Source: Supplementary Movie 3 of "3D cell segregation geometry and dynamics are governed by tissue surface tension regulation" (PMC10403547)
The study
The authors mix pairs of vertebrate cell types in suspension, film the 3D aggregates they form, and test how cell adhesion and actomyosin contractility affect the arrangement of the cells.

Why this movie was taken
It is a basic, untreated example for one of the cell pairs, with no inhibitor and no genetic change. Primary goldfish keratinocytes (PFK, from scales) are labelled with CellTracker Red, and cells of the EPC fish keratinocyte line with CellTracker Green. The dyes mark the whole cell and only show cell type; where the two signals overlap, the image looks yellow or orange. Approximately equal numbers were mixed in non-adherent agarose wells (800 µm wide and deep, about 3000 cells per well), where cells can stick to each other but not to the substrate. Single panel, epifluorescence (not optically sectioned), 10 min per frame, 57 frames. The printed clock gives time after mixing, from 0.8 h to 10.1 h. Scale bar 100 µm.

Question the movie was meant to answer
How are the two cell types arranged in the aggregate over time, and does the aggregate's shape or size change?

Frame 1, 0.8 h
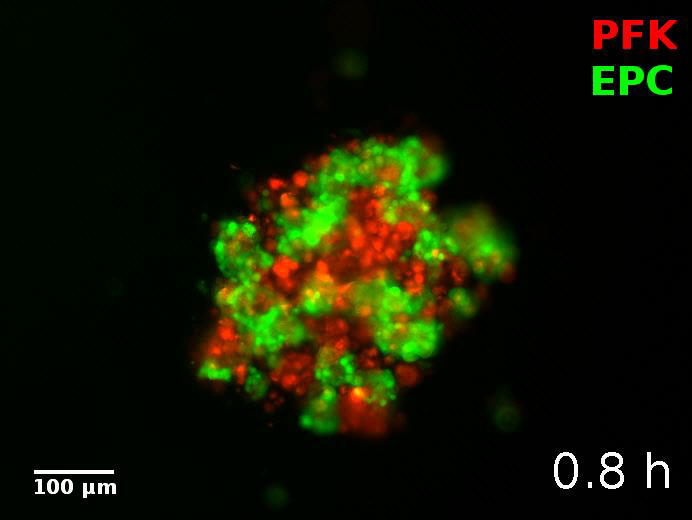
Two fish skin-type cell populations, primary goldfish keratinocytes (PFK) and the EPC keratinocyte line, have begun to stick together in a well whose agarose floor gives them nothing to grip, so cell-cell contacts are their main anchorage. In other epithelial aggregates, cadherins bind neighbours and link to cortical actin, while myosin II sets the tension at each surface. If the two types differ in adhesion or contractility, random motion and contact exchange can sort them, typically with the more cohesive or tenser population inside, and the whole mass rounds up like a liquid drop. This untreated mixture tests whether that happens here.

At 0.8 h the aggregate is young and loosely bound. It spans roughly 400 µm, its outline is lobed, dark gaps separate clumps, and many cells are still individually rounded, so contacts have probably not yet spread or compacted. PFK and EPC both reach the edge, but they are already unevenly placed: PFK signal dominates nearly four-fifths of the innermost part of the projection and only about 40-45% elsewhere, with EPC lobes forming a broken ring around that PFK-rich middle. Same-type clusters are several cells across. They could reflect early like-with-like adhesion in the first 50 minutes, which were not filmed, or incompletely dissociated clumps; one frame cannot decide. Mixed signal may simply be cells stacked in depth, since the image is unsectioned.

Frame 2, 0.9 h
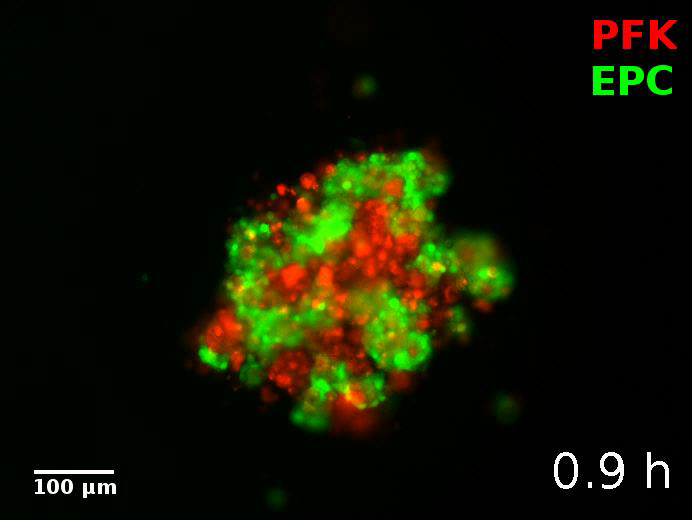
The aggregate is starting to compact while turning as a whole: within about 10 minutes it contracts by roughly 4% in each direction, turns clockwise by about 5° and shifts down by about 9 µm. Contraction and shift add up along the upper margin, which draws inward by 16-18 µm, and nearly cancel along the lower margin, which hardly moves; cells on the right sink by about 15 µm while those at the far left rise by 5-10 µm. The clumps travel as units. The large EPC cluster, the central PFK patch beside it and the EPC lobe below are all still recognisable and have the same neighbours, but they sit closer together, and some dark spaces between them have narrowed. Even this young, loosely packed mass therefore already moves coherently, held by its contacts.

Spreading cell-cell contacts, with cortical actomyosin pulling on them, probably drive this closure; the turn more likely comes from the mass settling or rolling in the well. The side lobes still project, so rounding is far from complete. PFK still predominate in the middle and both types remain at the rim: early compaction is proceeding without visible sorting.

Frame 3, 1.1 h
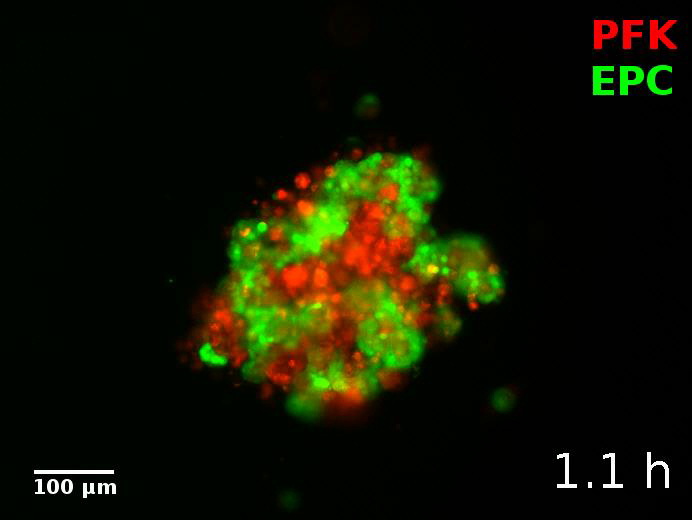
The aggregate keeps compacting, and the pull now shows on the sides that lagged before: the lower margin rises by roughly 15-20 µm, and the right-hand lobe moves about 10 µm toward the main mass, with its EPC-rich neck more closely joined to the body. The left PFK lobe and the EPC cells at its tip stay almost in place, so closure is uneven, as expected if separate clumps are joined by contacts of differing extent.

Inside, dark gaps between clumps narrow further, and the lower-right EPC cluster looks smoother, with fewer distinct round cells. Its cells are probably flattening against one another as adhesions widen and cortical tension draws them together, although a focus shift could also blur their outlines.

The main PFK and EPC patches keep their neighbours, with PFK still predominant in the middle and both types at the rim. Tightening is therefore outpacing any cell-type rearrangement. A few cells remain unattached in the well, and one loose EPC-rich clump above the top lobe has closed from about 70 to 25 µm away since 0.8 h.

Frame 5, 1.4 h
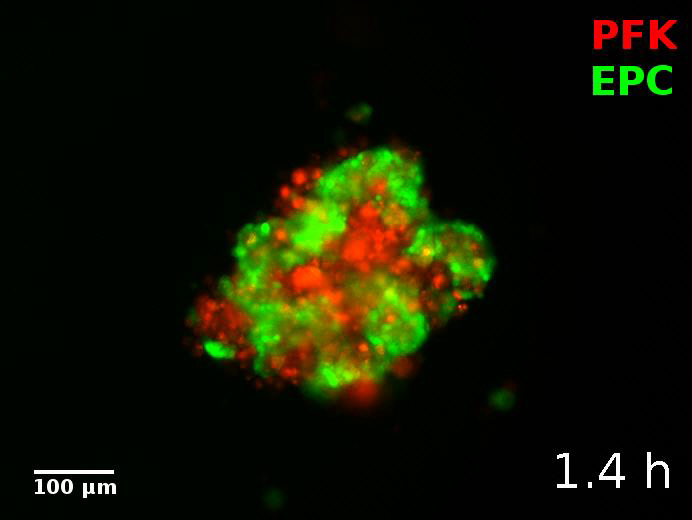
The clumps are now rounding up individually faster than they fuse into one mass, while the whole aggregate turns counterclockwise by about 4-5° and shifts up by roughly 8 µm. The turn lifts the right-hand lobe by about 20 µm, and the lobe also draws in by roughly 10 µm; its curled outline becomes a compact dome on a broader junction with the body. The top EPC lobe narrows. The lower margin rises by about 15 µm, partly because the body shifts. Notches persist between lobes, so local contact spreading and cortical tension are probably acting before the whole aggregate can relax.

A difference between the cell types is emerging. EPC-rich margins at the top, right and lower right are smooth and continuous, suggesting broad EPC-EPC contacts. PFK at the upper-left and left edges remain beaded and rounded, so they are probably less tightly joined there. In the interior, though, two neighbouring PFK patches close into one, so PFK can also cohere.

EPC outline the right and lower-right clumps around mixed signal, a possible local envelopment, but unsectioned images cannot establish it. PFK still predominate in the middle, and both types share the rim.

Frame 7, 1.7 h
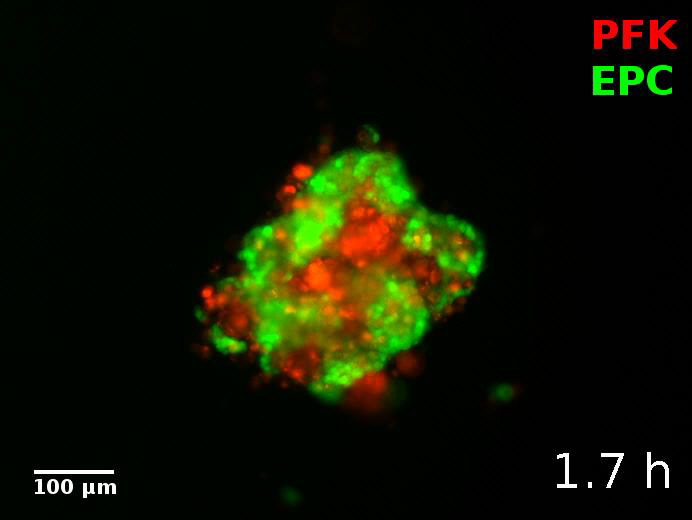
The aggregate is now drawing in from both sides while still turning counterclockwise, by about 3-4°. The right-hand lobe moves inward by another 10 µm or so, and the left PFK lobe with its EPC tip, which lagged earlier, moves in by a similar amount. Overall width falls by roughly 20 µm. The gap between the right lobe and the lower-right EPC cluster narrows and the notch beside the top lobe becomes more open, so the lobes are starting to merge. Widening contacts, with cortical tension rounding the surface, probably drive this. The loose EPC-rich clump that had been closing on the top lobe now touches it, so the mass is still recruiting stragglers.

EPC cells also join neighbouring EPC along the margin: the lower-right cluster and the bottom patch now form a nearly continuous band where PFK spots had separated them. Meanwhile, the central PFK patch becomes more compact, and some upper-left PFK draw together. Like cells may therefore be consolidating as the mass tightens, although tilt or overlap in depth could contribute. PFK still occupy the left, upper-left and bottom edges, so this is not yet an EPC shell around a PFK core.

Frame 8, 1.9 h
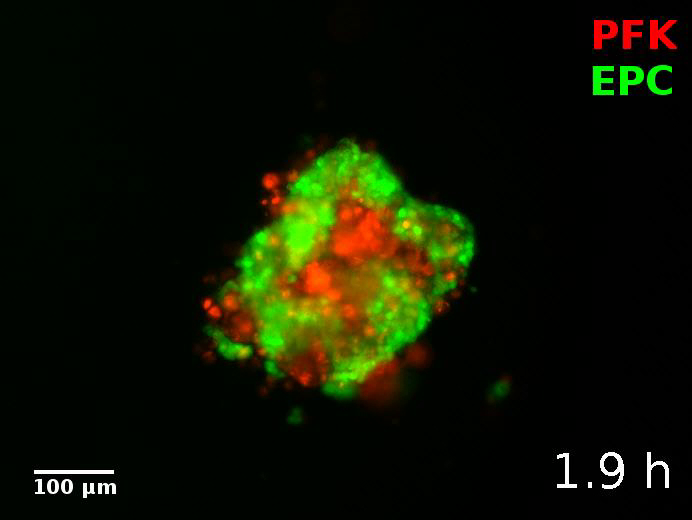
The aggregate turns as a single body, faster than before. The top EPC lobe swings left by about 17 µm, the bottom EPC patch and the PFK beneath it shift right, the right lobe rises and the left EPC tip sinks, while the central PFK patches move little. That is a further counterclockwise turn of about 6° in 10 minutes, and PFK and EPC turn by the same angle. Cell contacts therefore carry force across most of the mass. Uneven contraction, or a change in its resting position on the non-adherent agarose, could cause the turn.

Rounding continues more modestly: the right lobe's outer edge draws in by about 10-15 µm, partly through the turn, and its notch with the top lobe becomes shallower. The loose EPC-rich clump that touched the top lobe at 1.7 h no longer stands apart from it, so the EPC margin has taken it in. Beside that margin, the upper-left PFK remain round and now stand farther out, as if loosely tethered. The main patches keep their neighbours, so sorting has not visibly advanced. Another unattached EPC clump jumps about 100 µm closer below the aggregate, probably by drifting or rolling in the well, but has not joined it.

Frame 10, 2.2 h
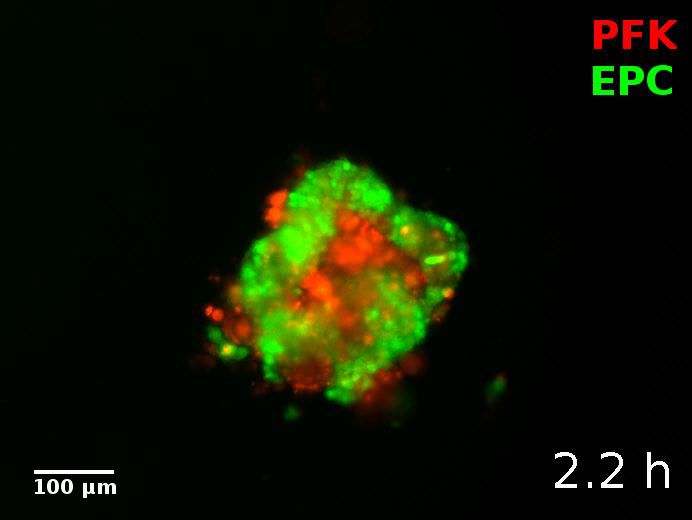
The aggregate now shifts downward and shortens rather than turning. The interior patches of both types move down by about 10-12 µm in 20 minutes, which is the motion of the body as a whole; the top EPC lobe sinks by roughly 15-20 µm and the lower edge by less than 10 µm, so the lobe is being drawn into the body as well as shifting with it. The height falls by about 10 µm. The right lobe pulls in slightly, but its notch persists.

At the upper-left rim, separate round PFK gather into a compact clump against the EPC margin. These PFK can therefore build contacts with one another even while outside the mass, which weakens my earlier impression that they are simply loosely tethered.

Inside, the two central PFK patches come closer and nearly form a chain, while EPC line more of the left and upper margin smoothly. This favours like-cell consolidation, probably through contact spreading under cortical tension. PFK still sit outside the EPC at several edges, so no closed EPC shell exists. One EPC in the right lobe looks elongated, perhaps spreading over its neighbours, or merely coming into focus.

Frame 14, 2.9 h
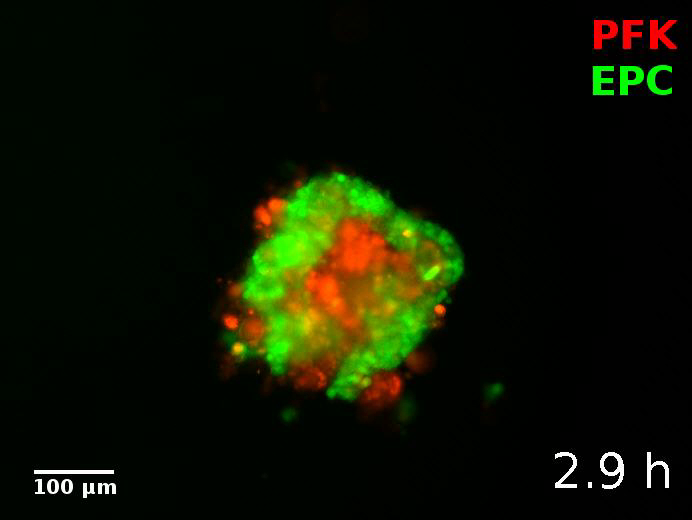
The separate lobes are merging into one body. EPC from the right lobe now meet EPC of the lower-right cluster and the top lobe, so both notches nearly vanish and a continuous EPC margin runs from the left flank over the top to the lower right. The lower notch closes mostly by 2.6 h, then change slows. Height and width each fall by only about 20 µm in 40 minutes, slower than the early compaction, as expected if new EPC-EPC contacts close the gaps and surface tension then smooths the shape.

The arrangement is becoming clearer: the central PFK patches join into one mass flanked by EPC. However, PFK clumps persist outside, at the upper left, left and bottom. The bottom one now looks like a rounded ball, though sharper focus contributes. PFK therefore probably cohere with each other without readily entering the EPC layer, leaving envelopment incomplete.

The elongated EPC keeps its shape while tilting, so it is unlikely to be just a focus effect.

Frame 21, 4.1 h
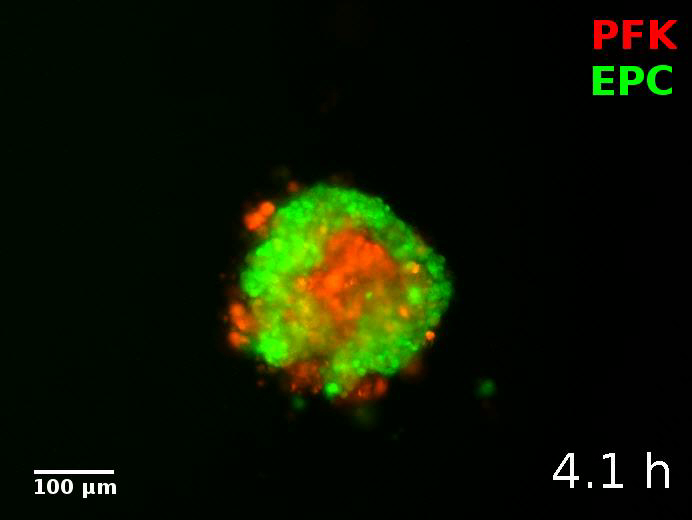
The EPC layer is now smoothing into a nearly round body, with most of the remaining right-hand corner absorbed by 4.1 h. The EPC-covered body shrinks by about 15-20 µm in width and height over 1.2 h, a slower compaction than before, while its outline loses most of its remaining corners. Cells on the right side move down by roughly 25-45 µm while those on the left rise by 10 µm or less, and the central PFK mass and the bottom EPC patch hardly move sideways. Clockwise turning of a rigid body would not explain that mismatch; the tissue is probably also deforming like a viscous liquid under surface tension, with the right flank flowing past the middle.

The central PFK patches lose the notch between them and form one broader mass, bordered by EPC on the left, top and right. Outside, the upper-left PFK pack into a tight clump and the left PFK gather too, yet neither enters. The bottom PFK ball flattens against the EPC, suggesting wider contact, though tilt could contribute. Like-cell cohesion therefore continues without full envelopment.

The elongated EPC turns upright, then looks round by 4.1 h, so its elongation was temporary or it is now seen end-on.

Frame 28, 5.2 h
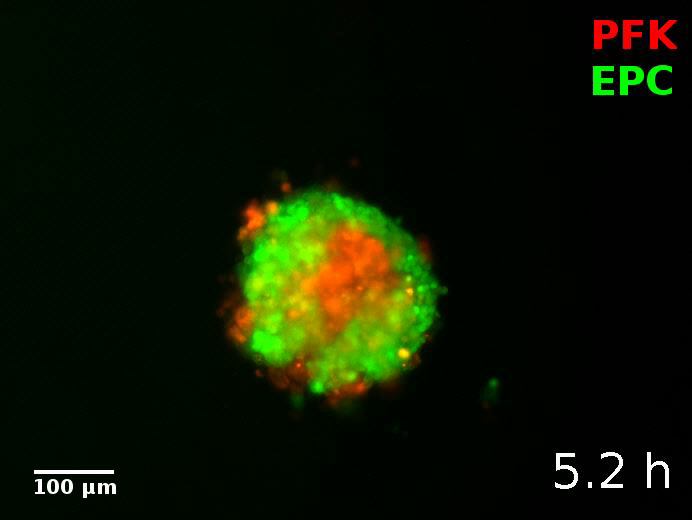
The aggregate has entered a slow phase in which its body shape is nearly settled and change is mostly local. The EPC-covered body narrows by about 15 µm over 1.1 h, almost entirely because the right flank draws in and its blunt corner rounds off, and it loses about 12 µm in height, mostly as the top sinks; the left margin holds. Cells of the lower right flank still move inward and down by about 20-25 µm while the left side barely moves, so this is local flow of tissue rather than a turn of the whole. This slowing is expected if surface tension has less curvature left to remove.

The central PFK mass keeps its place and EPC surround, but its separate cells become harder to distinguish, probably because their contacts broaden, though defocus could add to this. Outside, the projecting left PFK flatten against the EPC flank, mostly by 4.4 h, and the bottom PFK clump thins along the margin. PFK therefore seem able to adhere to EPC, yet none clearly enters the layer.

On the right, small round EPC cells or fragments now stand out, so that surface is less smooth than before; weak attachment, blebbing or cell damage could explain this. EPC enclosure remains incomplete.

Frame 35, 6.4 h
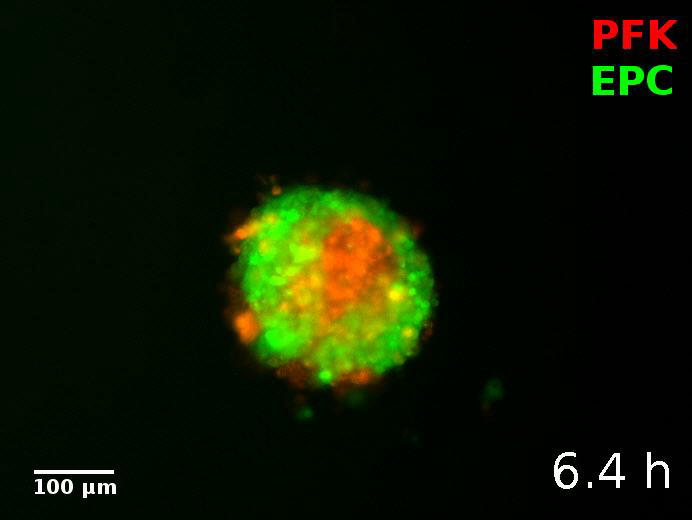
The aggregate is close to its settled round shape but still turns in its well: it swings counterclockwise by about 9° between 5.2 and 5.6 h, then back by a few degrees, PFK and EPC together. The EPC-covered body shrinks by only about 5-10 µm over 1.2 h, and the small EPC cells or fragments jutting from its right flank largely flatten back, so lasting damage there looks less likely. Rearrangement is mainly at the PFK-EPC boundaries.

Outside, PFK keep gathering with each other. A round PFK on the left flank, distinct at 5.4 h, moves about 20 µm down relative to the EPC beside it, reaches the neighbouring PFK and is packed into one compact clump by 6.4 h. The upper-left clump changes from a projecting knob to a tapered strip along the EPC margin, probably because its contact with EPC widens. Bright cells with mixed signal beside it come to lie inside the outline by 6.1 h; they could be entering, or simply overlapping EPC in depth.

The central PFK mass stays cohesive, with a straighter left border, as boundary tension might produce. PFK still remain outside at the left and bottom, so envelopment is stalled or very slow.

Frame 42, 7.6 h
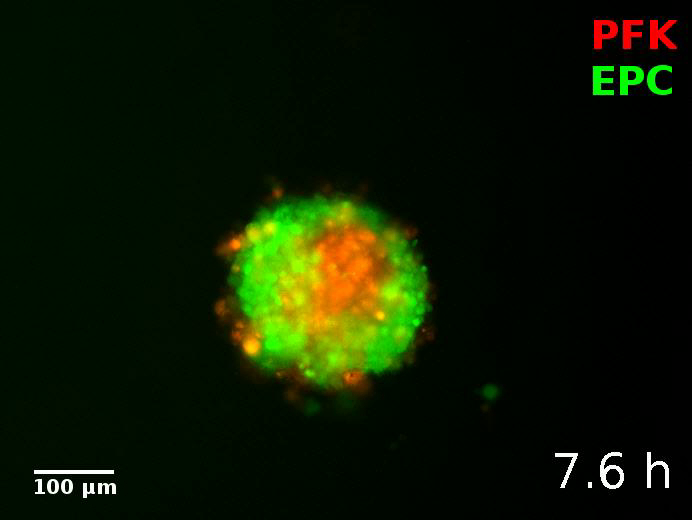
The aggregate has essentially stopped compacting and holds a steady, nearly round shape. The EPC-covered body stays about 240-250 µm across while drifting by roughly 10 µm and rocking back and forth by 2-3°, and its projected area falls by only about 3%, so surface tension and the packed cells' resistance are probably close to balance.

The PFK outside it remain less settled. The compact left-flank clump loosens from about 6.6 h: one bright, round PFK ends roughly 20-25 µm lower along the EPC margin, about half of it because the body drifts and turns, while smaller PFK or fragments spread along the flank above it. Their cohesion is therefore weaker or more reversible than I suggested, though cell damage could contribute. At the upper left, the strip resolves into a projecting PFK tip and mixed-signal cells aligned with the EPC margin; these may be incorporated, or merely overlap EPC.

The central PFK mass moves with the body and stays cohesive, but its straight left border becomes blurred, so that border no longer supports stable boundary tension. EPC still largely surround this core, while peripheral PFK keep envelopment incomplete.

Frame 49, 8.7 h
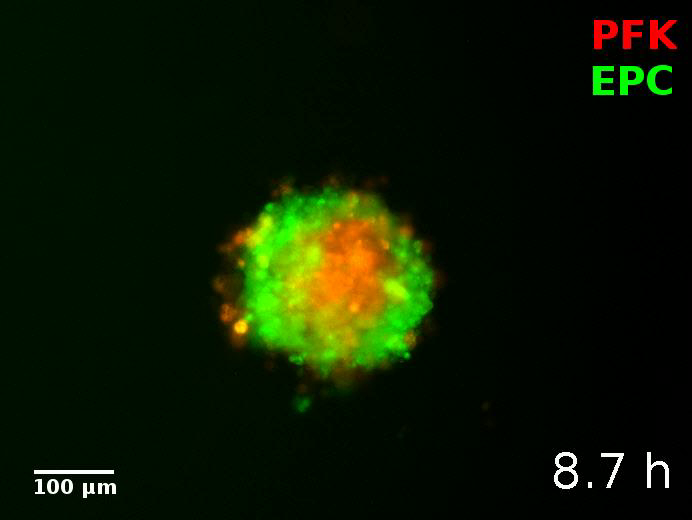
The aggregate holds its nearly round shape and is still recruiting loose EPC at its edge. An EPC clump that had lain about 90-100 µm off the lower right flank leaves that spot after 7.7 h; at 7.9 h a small EPC sits only about 15 µm from the flank, probably from that clump, and it reaches the margin by 8.7 h. Below the body, a newly arrived EPC meets the loose clump there and the two form one by 8.4 h, so EPC still bind each other readily. The jump takes 10 minutes or less, so drift or rolling in the well, not crawling, probably brought them in.

The body keeps its width, loses less than 10 µm in height, drifts about 10 µm up and 6 µm right, and turns clockwise by about 5°. On the left flank the EPC margin retreats by up to about 10 µm, mostly with that drift, while PFK outside stay behind. The bright round PFK rises by about 20 µm, no more than the turn and drift would carry it, but by 8.7 h stands clearer of the EPC, so its contact is probably weak.

Inside, a bright cell with mixed signal, probably a PFK, moves about 30 µm to the lower edge of the PFK core by 8.1 h and remains there, though it may merely overlap the core in depth. The core looks broader and rounder, still flanked by EPC. The bottom PFK clump fades, either covered by EPC or out of focus.

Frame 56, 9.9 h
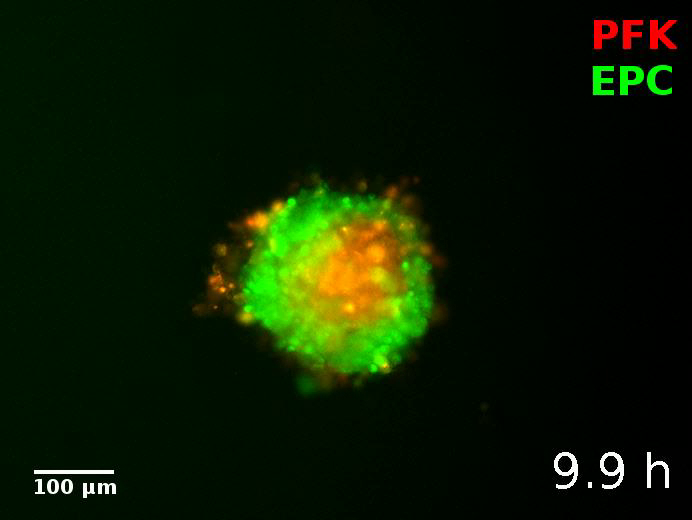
The aggregate keeps its size but turns clockwise by roughly 12-15° between 8.7 and 9.9 h, the largest turn of the plateau, with cells at the top moving right, those at the bottom left and those on the left up. PFK core and EPC turn in the same sense, as a joined body would. The EPC-covered body stays about 235-240 µm across.

The EPC border around the PFK core also looks more complete. Along the lower side, where mixed signal interrupted the EPC at 8.7 h, EPC signal now forms a more continuous rim and the shallow lower-left notch fills by about 9.6 h. The turn carries bottom EPC toward that notch, so it explains part of this; EPC may also be spreading and joining across the gap. PFK remain visible beneath that rim, so the lower clump was not fully enclosed, as I had thought possible.

The bright round PFK on the left rides up with the turning EPC margin and stays against it, dimming after 9.1 h, so it is attached. Its neighbours instead break into small bright spots and end about 20 µm farther from the EPC margin by 9.9 h, suggesting weak attachment, with blebbing or cell death possible. The loose EPC clump rises roughly 20-25 µm to the lower edge, but adhesion is unproven.

The PFK core stays cohesive, although its left boundary blurs into mixed signal. The result is a mostly EPC-bordered PFK core with leftover PFK outside.

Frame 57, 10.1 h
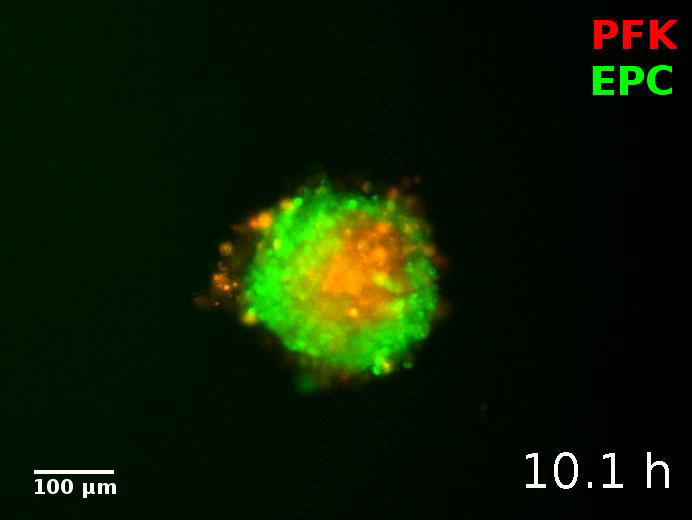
The aggregate has reached a near-steady arrangement: over these last 10 minutes the EPC-covered body stays about 235-240 µm across and shifts right by only about 5 µm. The PFK core and EPC border move with it and without turning, as expected of mechanically joined tissues. The PFK on the left flank stay outside but move almost as far as the body, so they are still tethered, directly or through neighbours. At the lower right, one small EPC or fragment stands clear of the margin; detachment or refocusing could explain it.

An elongated cell with strong EPC signal, hazy at 9.9 h, becomes distinct across the PFK core, possibly an EPC lying over it. My term "core" assumed depth: without sectioning, these PFK could instead form a cap facing the lens.

Overall, a lobed mixture roughly 400 µm wide has compacted and rounded. PFK were already frequent in the middle; the clearest change is that EPC have come to dominate the ring around them, while mixed signal at the upper right and leftover PFK outside show incomplete sorting. Differences in cohesion or cortical tension probably drive it, but this untreated movie cannot separate them.

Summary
Two fish keratinocyte populations, denied a substrate, use cell-cell contacts as their main anchorage and draw a loose mixture into one rounded tissue. At 0.8 h the aggregate is lobed, roughly 400 µm wide and patchy, with PFK already predominant in the middle and both types at the rim. From the first interval it turns as one body (about 5° by 0.9 h, 6° at 1.9 h, still 9° near 5.4 h and 12-15° from 8.7 to 9.9 h), so contacts hold it together throughout; rolling in the well could supply the force. By 2.9 h EPC from separate lobes meet along much of the margin, while central PFK patches join. The body is nearly round by 4-5 h, then changes slowly, remaining about 235-250 µm across from 7.6 to 10.1 h. Loose EPC clumps are still recruited, at the top by 1.9 h and at the lower right near 8 h.

Widening adhesions probably drive compaction and rounding, as in other aggregates; the part played by cortical actomyosin is less certain. In a companion movie of this cell pair, a ROCK-inhibited aggregate narrowed as much by 10 h (about 37%) as its untreated partner, but its PFK and EPC stayed more interspersed; that is one aggregate of each. Because the image is a projection, the aggregate may also have thickened, so its narrowing need not mean volume loss.

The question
The movie answers the shape question clearly and the arrangement question partly. The aggregate goes from lobed and roughly 400 µm wide (0.8 h) to nearly round, with an EPC-covered body of about 240 µm (10.1 h); its projected area nearly halves, about four-fifths of that loss falls before 4-5 h, and 7.6 h shows the plateau. PFK dominate about four-fifths of the innermost part of the projection at every stage. What changes is the ring around it, where the PFK-dominated share falls from about 40% (0.8 h) to 25-30% (2.9 h) and 10-15% (10.1 h), leaving a PFK-rich centre flanked by EPC. The outermost fringe, about 40% PFK at the start, still holds a comparable share at the end. This suggests PFK inside and EPC outside, with PFK left over. Unsectioned images cannot distinguish an enclosed core from a surface cap, and the 3D view of the companion untreated aggregate still shows PFK exposed at its surface at 10 h. The movie does not identify the mechanism.

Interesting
1. The PFK centre grows from patches already near the middle at 0.8 h. Arrangement may therefore arise largely by clump fusion and EPC closing around them, rather than by single PFK migrating inward; some sorting may also precede filming. Moderate confidence. Tracking nuclei in light-sheet movies, starting from fully dissociated cells at time zero, would test this.

2. PFK behave in two ways: central PFK stay cohesive, whereas some outer PFK loosen, break into small spots and trail the left flank by 9.9-10.1 h. They could be damaged cells, a less adhesive subtype, or healthy cells stranded outside. Their exclusion is clear; its cause is uncertain. Viability dyes, cadherin staining and re-aggregation of sorted PFK would help.

3. PFK signal shifts toward mixed signal by 7.6-10.1 h, even in PFK outside the EPC. This probably reflects display more than biology: the EPC-channel background rises about threefold and the whole aggregate brightens in that channel, while the number of saturated pixels stays nearly constant as the area halves, as expected if each frame is rescaled to a fading dye. Dye transfer or uptake of EPC debris remains possible, with low confidence. PFK-only controls, raw channel intensities and genetically encoded labels would test it.

